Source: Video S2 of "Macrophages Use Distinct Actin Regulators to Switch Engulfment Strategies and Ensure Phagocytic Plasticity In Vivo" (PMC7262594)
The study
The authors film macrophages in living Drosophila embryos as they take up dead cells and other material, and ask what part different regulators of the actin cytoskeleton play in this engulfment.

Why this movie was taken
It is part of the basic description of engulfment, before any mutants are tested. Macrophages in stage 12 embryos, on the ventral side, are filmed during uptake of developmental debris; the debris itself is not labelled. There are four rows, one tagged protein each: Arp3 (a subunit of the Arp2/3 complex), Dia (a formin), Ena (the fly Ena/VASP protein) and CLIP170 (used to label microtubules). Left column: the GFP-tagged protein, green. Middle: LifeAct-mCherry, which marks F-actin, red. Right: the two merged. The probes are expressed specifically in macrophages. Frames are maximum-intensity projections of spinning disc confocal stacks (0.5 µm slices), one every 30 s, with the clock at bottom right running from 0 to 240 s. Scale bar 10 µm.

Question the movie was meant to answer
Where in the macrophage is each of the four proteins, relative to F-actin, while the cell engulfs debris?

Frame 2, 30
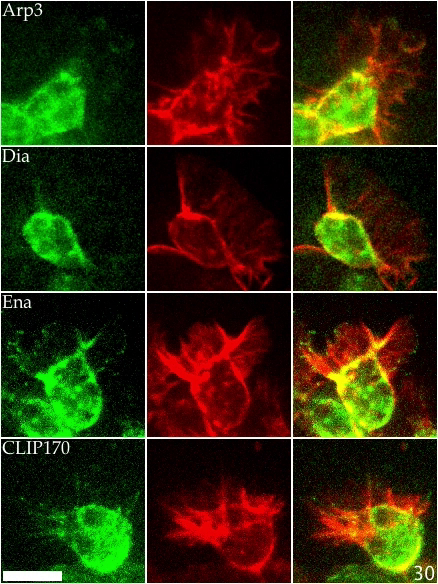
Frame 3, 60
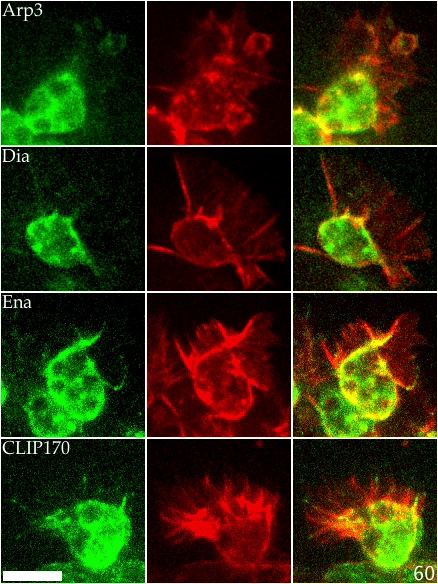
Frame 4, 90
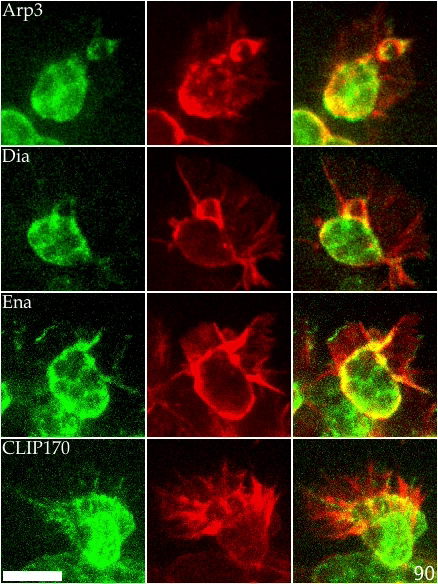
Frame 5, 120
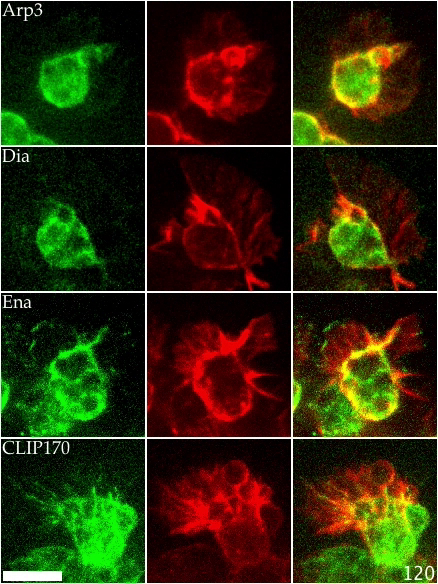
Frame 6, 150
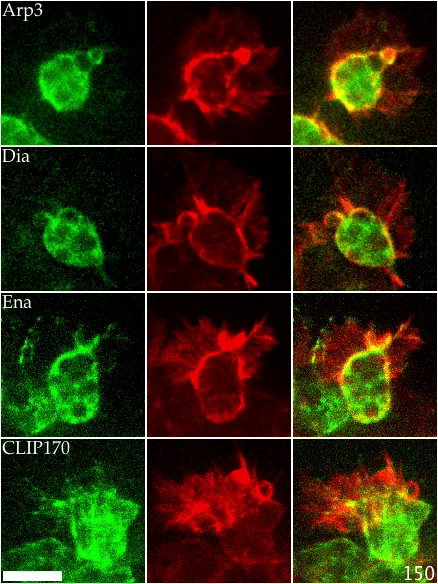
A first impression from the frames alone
The cell body may travel to the meal as much as the meal is drawn in. Seen: between clock 60 and 150 the gap between the F-actin/Arp3 ring and the cell body closes. By eye, the Arp3-filled body shifts several micrometres toward the ring, leaves its neighbour and rounds up, while the ring moves only a few micrometres in the field. Earlier notes described this mainly as inward movement of the ring. Inference: the cup or its lamella may anchor the cell, so that contraction brings the body to the particle and couples engulfment to migration. Alternatives are ordinary migration in that direction, or recoil after release from the neighbour.

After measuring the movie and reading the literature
Macrophage body moves partway towards its meal
As one fly macrophage swallowed debris, its cell body shifted about 3 micrometres towards it while coming loose from a neighbouring cell, but the debris did most of the travelling, and in two of three other engulfments the body did not advance.

This note rests on one cell, and the test that would settle it is missing: the Arp3 panel has no tissue landmark, no depth and no force or myosin readout, and 30 s frames cannot order detachment and pulling.

What is seen: between clock 60 and 150 the body of this one cell shifts about 3 um towards the actin ring, nearly all by 120 s, then stays put. In that interval it parts from its neighbour and rounds up. Uniform drift does not account for this, because the neighbour does not follow; slow tissue drift is not excluded.

What needs correcting: the ring is not nearly still. I read the first ring as moving about 6 um and becoming a vacuole against the body by 150 s, with a second, smaller cup behind it. On that reading the body supplies about a third of the closure (23-43% with assumed reading errors). If the two rings were one object, the shares would be near equal; I think this less likely. Part of the body shift is change of shape: front 1.8 um, rear 3.3 um.

Repeats: in 2 of 3 engulfments registered to tissue the body did not advance. In Video S1 two corpses were drawn in 9.7 and 7.8 um while the bodies slipped back 2.3 and 0.9 um. In Video S5 a filopodial cell advanced 3.1 um as its ring came in 8.1 um. In these three the particle did most of the travelling.

Explanation, inferred: a polarised, dispersing macrophage lets go at the rear while its lamella brings in debris. The net pace, about 2 um/min, is near the paper's mean control speed, and the Dia-row body moves similarly but sideways to its cup. Against this, the fastest minute (3.5 um) exceeds that mean and every 60 s advance in the registered cells (at most about 1.4 um), coincides with cup retraction, and is not followed by further migration. Recoil after separation therefore stays a serious rival, with precedent in colliding fly hemocytes. Pulling by an anchored cup is untested, and the supposed anchor moves.

The paper already says lamellipods carry macrophages to corpses and that migration and envelopment are probably interdependent; Figures 1-4 and S1 add no body or ring tracks. Body movement during phagocytosis is measured in cultured macrophages (PMC13117700). What remains is a coincidence of timing in one cell, so I score it low.

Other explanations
1. An anchored cup or lamella pulls the body forward (first reader), about 15%. For: same time window; body stops when the particle arrives; the mmc6 cell advances 3.1 um during draw-in. Against: no advance in 2 of 3 registered engulfments; the Arp3 ring itself moves about 6 um in the field. Never tested: adhesion, force, myosin.
2. Recoil after the contact with the neighbour breaks, about 25%. For: the burst is fast and brief, the cells part and the neighbour also retreats; in fly hemocytes, laser release of tension during collision moves the body away from the cut (PMC4398973). Against: the body's advance is spread over 60-120 s and the neighbour is still retreating at 120-240 s, slow for recoil; 30 s frames cannot resolve one.
3. Tissue drift or an outline error at clock 60 explains most of the shift, about 5%. For: no landmark, touching cells. Against: 2.1 um of the advance is from 90 to 120 s with the body separate, and the neighbour does not follow.

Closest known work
Nearest: PMC13117700 (opened, passages): cultured macrophages on opsonised microneedles; cell centre and trailing edge move towards the needle during membrane extension, coupling weaker in retraction. Same: body displacement towards a target during phagocytosis. Differs: culture, fixed needle, population statistics; ours is one cell in vivo during cup retraction.
PMC4398973 (opened, passages): fly hemocyte contact repulsion, lamellar tension and recoil. Same cell type and a rival mechanism; the passages read do not concern engulfment.
PMC9674339 (opened, passages): zebrafish microglia transport phagosomes along branches to the body, or migrate to targets when microtubules are lost. Same two routes; different cell.
PMC11802916 (opened, passages): lamella and rounded cortical body in fly hemocytes; no engulfment passage returned.
PMC8585483 (not opened): forces constricting a target in phagocytosis.
Left as new: only the split of body and particle travel in one fly cell, too little to count as a finding.

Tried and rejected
Centroids before 60 s: rejected, watershed unstable on fused cells. Line profiles at 60-90 s ran into the neighbour and at 120 s into the cup; percentile edges used instead. My first mmc2 corpse positions were hand-read and visibly off the left corpse in some frames; redone from the red signal: 9.7 um (was 9.1) and 7.8 um (was 8.8), conclusion unchanged. Equal sharing of closure: not supported if the two rings are different particles, as read. Body comes to the meal as a general rule: fails in 2 of 3 registered engulfments. Ena and CLIP170 body tracks contaminated by neighbours, not used.

